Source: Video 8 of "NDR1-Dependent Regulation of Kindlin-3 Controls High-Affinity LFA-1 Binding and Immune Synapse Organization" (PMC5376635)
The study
The authors examine how mouse T cells adhere to antigen-presenting cells through the integrin LFA-1 and its ligand ICAM-1, and test the role of Rap1 signalling. Most of the work uses supported lipid bilayers; this movie is from lymph node tissue.

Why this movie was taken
To look at T cell-dendritic cell contacts when LFA-1 is blocked. OT-II T cells (red), which recognise an ovalbumin peptide, were applied with a blocking anti-LFA-1 antibody (KBA) to a cut mouse lymph node containing ovalbumin-peptide-loaded, bone marrow-derived dendritic cells (blue). Two-photon imaging, one panel, a frame every 15 s; printed clock in min:s, 00:00 to 05:30. Field about 25 µm × 25 µm if this is Video 8; no scale bar visible in the frames checked.

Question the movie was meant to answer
How do T cells move and contact antigen-loaded dendritic cells when LFA-1 is blocked, and how long does any contact last?

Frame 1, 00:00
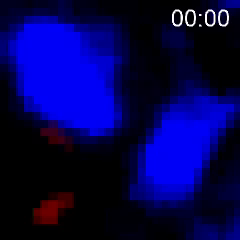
Two kinds of cell are meeting in lymph node tissue: OT-II T cells, whose receptor recognises an ovalbumin peptide on MHC class II, and dendritic cells (DCs) loaded with that peptide. T cells normally crawl through the node scanning DCs. In other work, receptor recognition signals through Rap1 and its partners to activate LFA-1, which binds ICAM-1 on the DC; the T cell then slows and can build a lasting synapse. Here the KBA antibody should block LFA-1, so the movie asks whether antigen recognition and the remaining adhesion can still hold a T cell on a DC, or whether it touches and moves on.

At the start, two DCs present broad bodies, about 10-12 µm across in this 25 µm field. A weak T cell patch abuts the margin of the larger DC; this fits a contact, but with detail no finer than about 0.8 µm it could be mere proximity. A brighter T cell patch lies several micrometres away, touching neither DC body. Both patches are smaller than a whole lymphocyte, so they could be two cells each partly detected, or two ends of one cell whose middle lies outside the imaged depth. One frame cannot show whether the apposed part is arriving, held or passing.

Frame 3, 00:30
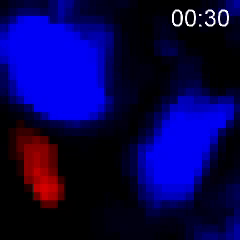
The T cell is becoming visible as one elongated, polarised body beside the larger DC, but it has not spread on it. The brighter T cell mass moves about 2 µm toward that DC in the first 15 s. It then hardly advances, while the space between it and the patch near the DC fills in, leaving one body about 9 µm by 3-4 µm, dim toward the DC and bright behind. This could be a crawling lymphocyte with a thin, actin-driven front and a thicker rear, though tilt in depth would look the same.

One cell whose middle was at first undetected is the simplest reading; two cells meeting remains possible. The brightening probably reflects more of the cell entering the imaged depth, not activation.

The dim end slips about 2 µm sideways along the DC's margin in the first 15 s, and the DC's nearest flank draws in by up to 1 µm while the other DC barely moves. A gap of about 1 µm remains at 00:30, so any initial contact was loose. In other work, T cells still crawl when LFA-1 is blocked in lymph node slices, but 30-40% more slowly (PMC4865483), so movement despite KBA is expected.

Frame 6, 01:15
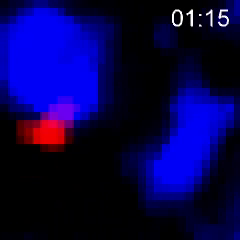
The T cell now makes its first convincing contact with the larger DC, so arriving at an antigen-bearing cell does not appear to need LFA-1 if KBA is blocking fully. Its rear advances about 6 µm in 45 s, near 8 µm/min, while its front hardly gains ground until 01:00 and instead swings along the DC's margin. From 00:45 the T cell already lies close enough to the DC that touch cannot be excluded. The body shortens from about 9 to 7 µm by 01:00, which suggests actomyosin contraction pulling the rear up. In the last 15 s the front pushes forward, lengthening the cell to nearly 8 µm, with about a third of its detected area overlapping the DC to a depth of 2-3 µm. Apposed membranes are likely, but the T cell could partly lie above or below the DC.

The brightest part shifts from rear to front by 00:45, so brightness is not a reliable guide to which end is thick; tilt or depth could explain it. The single body throughout favours one T cell.

Receptor-peptide-MHC binding could begin here, but neither signalling nor a synapse is visible, and a passing touch would look the same.

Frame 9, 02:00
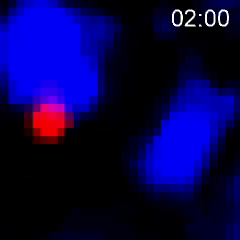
The T cell has slowed sharply and is staying on the larger DC, so the contact has become more than a momentary touch. Overlap persists in every frame for at least 45 s, while the T cell body shifts only about 1 µm, against about 6 µm of rear advance in the previous interval. Both DCs shift about 0.6-0.7 µm the same way by 02:00, so most of even that movement is probably shared tissue drift, and the T cell is nearly still relative to its DC.

By 01:45 the T cell has drawn in its dim side extension and become more compact. Its overlapping end edges about 1 µm along the DC's margin by 02:00, so the front is still repositioning slightly, and the cell does not spread broadly over the DC.

Receptor signalling may be imposing a stop, with peptide-MHC binding, other adhesion pairs such as CD2-CD48, or incompletely blocked LFA-1 holding the cell. Other work finds that DCs lacking ICAM-1 and ICAM-2 still stop OT-II cells through the receptor (PMC6682365). A chance scanning pause is equally possible: in the same study, T cells not specific for the antigen also made frequent contacts, lasting under 5 min.

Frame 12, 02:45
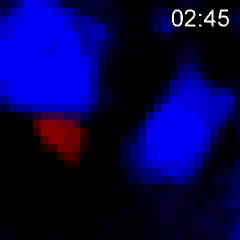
The T cell loosens its hold on the larger DC and repolarises, so the contact now looks more like a pause than a firm arrest. Clear overlap lasts through 02:15, giving roughly a minute of close contact. By 02:30 the T cell has pulled its overlapping tip back by 2-3 µm, while the DC's near margin barely moves. It has also stretched into a thin body about 9 µm long, pointing away from that DC and partly toward the other.

The T cell does not leave. By 02:45 its far end has drawn back by 1-2 µm, and its shorter, broader body lies against the DC margin with faint overlap. The extension was probably an exploratory protrusion, with actomyosin contraction shortening the cell again. The T cell signal also falls sharply, probably because part of the cell moved out of the imaged depth, which could exaggerate the separation.

Weak adhesion without LFA-1 would explain such a reversible contact, but ordinary scanning would look similar.

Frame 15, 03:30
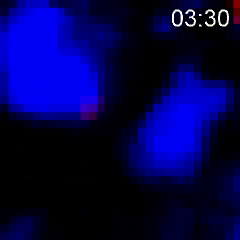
The T cell renews its contact with the larger DC, then slides along the margin and largely passes out of detection, which suggests a mobile hold rather than a stable synapse. At 03:00 its front overlaps the DC again while its free end draws in. By 03:15 it has flattened into a strip about 6 µm long against the margin, brightest toward one corner of the DC. The DC's margin has also advanced by about 1 µm, helping to close the gap. The flattening could be brief spreading after receptor recognition, or simply crawling along the surface; it lasts one frame.

By 03:30 only a weak patch about 2 µm across remains at that corner. The cell has probably moved above or below the imaged depth, so separation is not shown. Another bright T cell enters at the field's edge beyond the other DC, arguing against a general loss of label signal. Counting the loosening around 02:30, the encounter has lasted over two minutes, without showing whether residual LFA-1 or other adhesion holds it.

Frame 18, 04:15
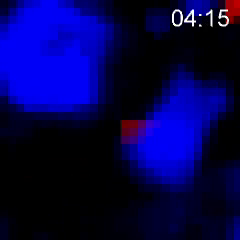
The T cell lets go of the larger DC and crosses to the second one, so antigen display on the first DC did not hold it in lasting arrest. At 03:45 it spans outward from the DC's corner, still overlapping it while a dim end reaches across the gap. By 04:00 it no longer overlaps the first DC but its rear lies within about 1 µm of it, while its front overlaps the other, so it may briefly bridge both. The rear advances about 4 µm over the last 30 s, near 8 µm/min. The DCs barely move, so the T cell is doing the travelling. In other work, lymph node T cells average above 10 µm/min and LFA-1 antibody removes mainly the fastest movement (PMC4865483), but one short run cannot show slowing.

The T cell signal recovers from the same corner, supporting the earlier idea that the cell had shifted in depth. The first encounter lasted about two and a half minutes, including the loosening near 02:30.

By 04:15 the rear is clear of the first DC by more than 2 µm, and the front has slowed against the second DC while the rear catches up, perhaps starting another contact. Weak adhesion under KBA could explain the release, but normal serial scanning could too.

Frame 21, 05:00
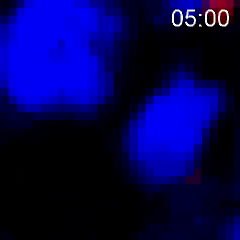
The T cell does not appear to settle on the second DC but keeps travelling across it, so the slowing seen at 04:15 was not the start of an arrest. The detectable part of the T cell moves inside the DC's outline by 04:30, crosses toward its far corner by 04:45 and lies faintly at that margin by 05:00. It covers about 8 µm in 45 s, averaging near 11 µm/min, while the DC barely moves. The middle step is about 4 µm in 15 s, fast for a crawling T cell, so different parts of the cell may be coming into view in turn.

Only a patch 1-2.5 µm across is detected, so most of the T cell is probably above or below the imaged depth. It may be crawling over or under the DC, and touch is not proven throughout. Overlap or close apposition has lasted about a minute, shorter than the first encounter.

This fits crawling with adhesion too weak to hold the cell, although ordinary scanning, or too little peptide signal on this DC, could look the same.

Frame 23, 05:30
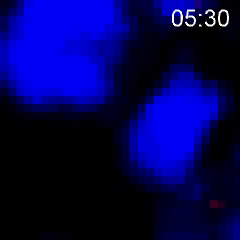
The T cell appears to leave the second DC and keep crawling, so neither antigen-loaded DC visibly held it for the length of the movie. Its detectable patch clears the DC's main body by 05:15 and lies about 3 µm beyond it by 05:30, moving about 3.5 µm in 30 s (near 7 µm/min) while the DC stays put. Weak DC signal, perhaps a thin process, reaches within 1 µm of the patch, so a fine contact could persist. The patch is heading toward another DC at the field's edge, but contact there is not shown. Only about 1 µm of T cell is detected, so continuity with the earlier cell rests on its consistent direction of travel, and the bulk of the cell could still lie against the DC out of depth.

The encounters lasted roughly two and a half minutes and one minute. Peptide recognition and any residual adhesion may have slowed the cell on the first DC without sustaining arrest. In the study's matching movie with control antibody, two T cells stay on one DC to the end, for six and a half minutes or more. The difference is in the direction expected if LFA-1 stabilises synapses, but one example of each cannot separate blockade from ordinary serial scanning.

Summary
OT-II T cells crawl through lymph node tissue and sample peptide on DCs. Receptor recognition normally activates LFA-1 through Rap1, and LFA-1 binding to ICAM-1 can help turn a touch into a lasting synapse. Here KBA should block that step.

The T cell, probably one elongated cell despite appearing as two patches at 00:00, approached the larger DC and overlapped it convincingly by 01:15. It stayed nearly still relative to the DC until about 02:15, then drew back its tip and stretched away near 02:30 without clearly separating. It lay against the DC again by 02:45 and renewed clear overlap at 03:00. It slid along the margin, partly left the imaged depth around 03:30, and by 04:00 no longer overlapped the first DC and had reached the second, perhaps briefly bridging both. A small detectable part then crossed the second DC's outline, averaging roughly 9-10 µm/min to the end, and had passed its main body by 05:15. At 05:30 only a patch about 1 µm across remained beyond it. The T cell therefore switched between pausing and crawling, without visibly settling into lasting arrest.

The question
The movie answers partly. The T cell still crawled, reached two DCs and appeared to leave both. The first encounter lasted about two and a half minutes (01:15 to 03:45), with a loosening near 02:30; the second lasted about one minute (04:00 to 05:00). Contact is best supported at 01:15-02:15 and 03:00-03:15, release from the first DC at 03:45-04:15, and crossing of the second at 04:00-05:15, where little of the cell is detected. Overlap could partly reflect cells at different depths, and the 15 s interval limits precision.

The study's control-antibody movie looks different: two T cells shift about on one DC but stay overlapping or within about 1 µm until it ends at 07:30, so each contact lasts at least six and a half minutes. In other work, nearly all OT-II contacts with peptide-loaded DCs exceeded 5 min, while those of non-specific T cells were shorter; yet DCs lacking ICAM-1 and ICAM-2 stopped OT-II cells about as well, with only conjugates lasting 20 min or more reduced (PMC6682365). Short contacts here therefore fit LFA-1 blockade, but one selected example per condition, without proof of complete blockade, cannot show that blockade caused them.

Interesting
1. The T cell stretched away from the first DC near 02:30, then re-engaged by 03:00. Receptor or residual adhesive signals may compete with its motility programme. I am moderately sure of the reversal, unsure of the cause. Imaging calcium and F-actin with peptide-loaded and unloaded DCs would test this.

2. The T cell went directly from one DC to the next, and the last detected patch headed toward another DC at the field's edge. Chemokines, stromal fibres or unlabelled DC processes might guide it, but DC crowding could make this chance. I am moderately sure of the route as far as the second DC, less sure beyond it, with low confidence in guidance. Tracking many cells against randomised paths, with fibres labelled and CCR7 blocked, would test this.

3. The larger DC had a weakly labelled shoulder away from the T cell from the start. It dimmed most around 03:30-03:45, and by 05:15 brighter DC signal had filled in beyond it, leaving what resembles an indentation. An unlabelled cell may press there, or the DC may be extending or folding around the gap. Confidence is low, since a depth shift could mimic it. Finer 3D imaging with labelled DC membranes and host lymphocytes would test this.

